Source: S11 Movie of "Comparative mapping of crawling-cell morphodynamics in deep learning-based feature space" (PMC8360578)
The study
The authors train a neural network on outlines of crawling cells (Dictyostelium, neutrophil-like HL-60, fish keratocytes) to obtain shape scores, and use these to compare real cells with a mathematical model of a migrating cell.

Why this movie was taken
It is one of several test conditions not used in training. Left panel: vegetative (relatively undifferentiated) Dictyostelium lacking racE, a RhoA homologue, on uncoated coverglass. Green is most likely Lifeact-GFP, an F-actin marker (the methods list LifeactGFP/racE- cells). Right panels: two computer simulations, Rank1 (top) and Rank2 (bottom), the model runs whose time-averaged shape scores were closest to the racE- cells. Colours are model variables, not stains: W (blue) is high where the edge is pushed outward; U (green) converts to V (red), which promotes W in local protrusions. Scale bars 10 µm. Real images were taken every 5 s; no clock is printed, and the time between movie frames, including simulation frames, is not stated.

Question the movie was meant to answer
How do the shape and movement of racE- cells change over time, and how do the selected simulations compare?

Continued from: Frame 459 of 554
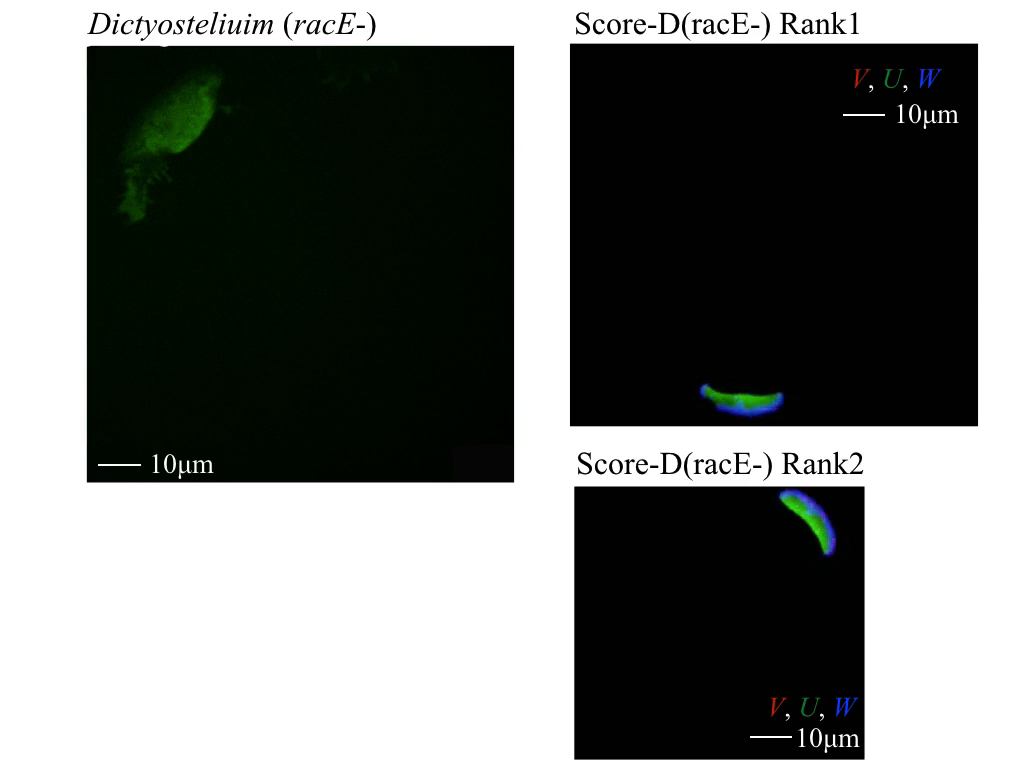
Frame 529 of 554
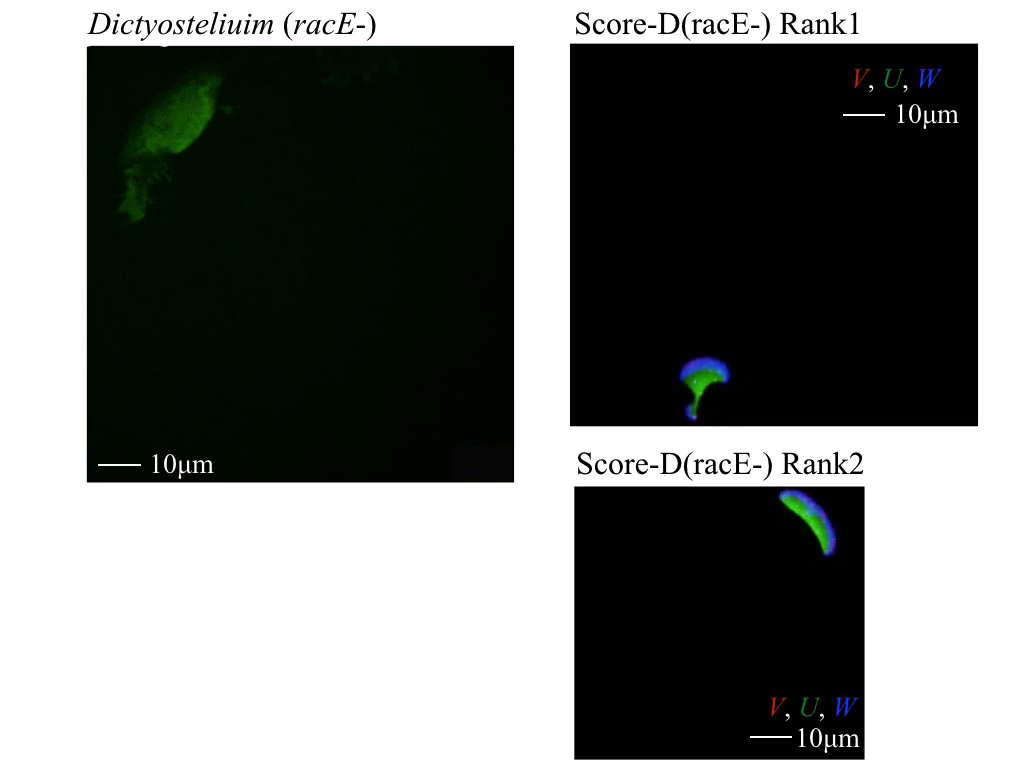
Rank1 reverses its polarity: the small W-tipped end, which could have broken off at frame 459, takes over as the leading front. The old front stops within about 1 µm of the panel's edge and does not advance again. W then expands several-fold around the small end while the old front loses it; the crescent's opposite end tapers to a spike and is pulled in, leaving a compact cell about 10 µm across with W around much of its edge. W then separates into two domains facing opposite ways. The larger drives a new cap about 7 µm beyond where the small end began, while the smaller holds the other tip nearly in place and the W-free body between them is drawn into a stalk.

A small W domain can therefore win, probably by gaining W as the old front loses it. Faint V appears at the small end for several frames as W starts to spread there, consistent with V promoting W, though it is too brief and weak to show that it triggers the takeover. The stall at the panel's edge makes a boundary effect likely if the simulation ends there.

The racE- cell and Rank2 remain held.

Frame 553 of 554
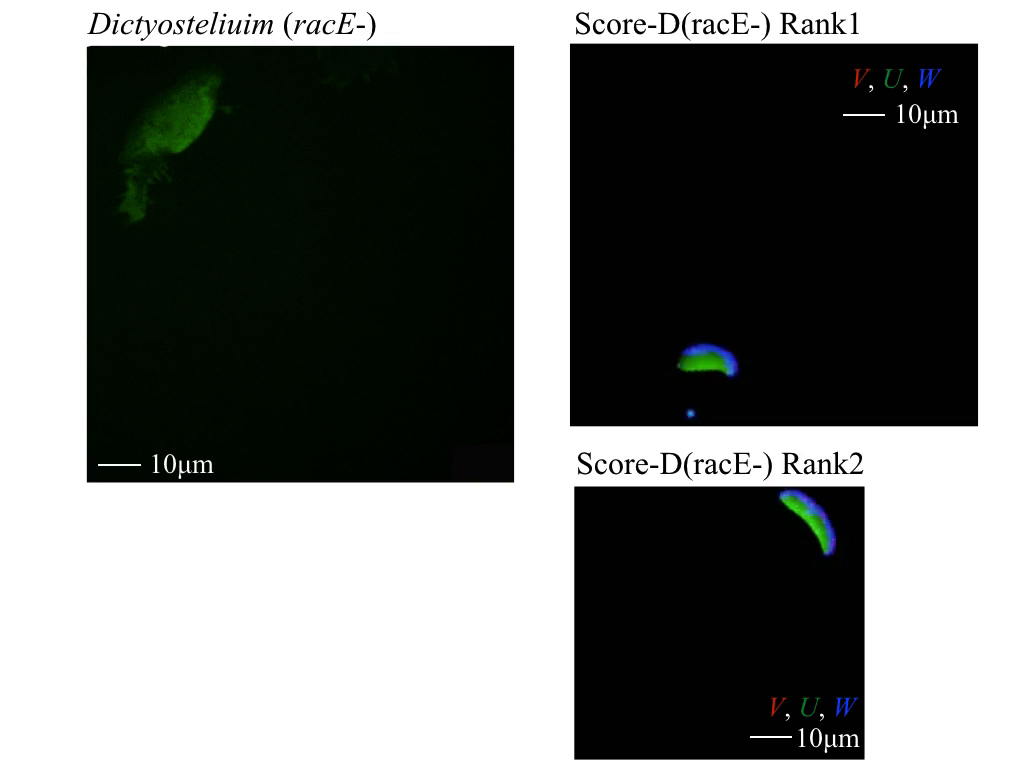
Rank1 completes its reversal by cutting away the losing front. The W-free stalk between the two opposed W domains thins and snaps early on, again as expected when W pushes both ends apart. The fragment rounds into a W-rich dot that stays in place and shrinks, while the survivor quickly draws in its rear stump. W spreads along the survivor's convex edge, which advances about 3 µm as the cell widens from roughly 11 to 14 µm, restoring a crescent. Late on, a faint trace of V appears with W at one end; W then wraps that end more fully while the opposite end loses it and begins to taper. This weakly supports V biasing where W persists, though the trace is brief.

The racE- cell and Rank2 remain held, so the adherent lobe's fate is unresolved. Over the movie, the real and model cells share crescents, dividing fronts and stretched necks, but Rank1 and Rank2 repeatedly shed pieces whereas the real cell mostly recovered its tails, probably through cortical contraction and elastic tethers that the model may lack.

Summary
The racE- cell crawls by extending a broad, smooth front while its lagging regions thin, turn spiky and are drawn in, probably by residual contraction and elastic recoil as adhesions release. No clock is shown, so times are frame numbers. It withdraws a tail by frame 65 and a stub by 91, becoming a crescent lying across its path. Its front divides from 107 to 137, nearly tearing the cell, but the smaller lobe collapses back by 151 and its remnant rejoins by 169. It rebuilds its front around trailing tufts (185–201), then strands a lower lobe. The image is held from about 212, with that lobe's fate unknown.

In the model cells, W drives edges outward. Lasting W gaps become necks that often snap; fragments shrink and survivors rebuild crescents at a nearly constant total area of about 90 µm². Rank2 breaks three times (about 55, 211 and 310) and is held from about 391. Rank1 recovers one stalk (49), breaks at about 209, 238, 308 and 385, repairs gaps by 459, then reverses and cuts off its old front (about 532).

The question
The movie answers partly. The racE- cell alternates between broad crescents or fans and irregular shapes with tails or rival fronts, while its centre travels nearly 90 µm on a fairly steady diagonal heading (frames 1–212). If its images are consecutive 5 s exposures, this takes about 7 min, or roughly 12–13 µm/min. The simulations share its crescents (91, 151), notched fronts and stretched necks (137, 201). They differ in being smaller (about 90 against 390 µm²) and smoother-edged, lacking spiky tethers, and shedding pieces where the real cell mostly recovers them (151–169). Rank1 also reverses late, which the real cell does not do while recorded, but it does so at the panel's edge, where a boundary effect is likely. The study's separate movie of vegetative Dictyostelium shows a compact cell of about 140 µm², so this racE- cell is unusually large; with one cell each, unstated simulation timing and no displayed scores, neither RacE's role nor the speed match can be judged.

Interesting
Rear F-actin sharpens as a stub is withdrawn and then fades there but not at the front (79–91); a rear rim also sharpens as the ends narrow (169). This could mean that contraction persists without RacE, and in other Dictyostelium cells myosin II accumulates in retracting pseudopods [PMC8666840]. I am only moderately confident: thickening or actin waves could look similar, and the fade at 185–201 is shared by the whole cell. Imaging myosin II and PIP3 together, and inhibiting myosin, would test it.

The near-split reverses (121–169): the smaller lobe collapses and rejoins while the larger one gains about as much area as it loses. A thin strand, faintly visible in F-actin, probably returned its contents. I am fairly confident of the rejoining, less so of the cause. A membrane dye, cytoplasmic tracer and nuclear marker would reveal the connection and whether the lobe held a nucleus; cutting the bridge with a laser should prevent recovery.

The cell holds its heading although parts of its front keep failing. A wide crescent may carry enough front for one stretch to continue when another stops, as in keratocyte-like Dictyostelium known from other work. This is tentative, from one cell. Tracking many racE- and wild-type cells, grouped by size and nuclear number, would separate cell size from RacE loss.

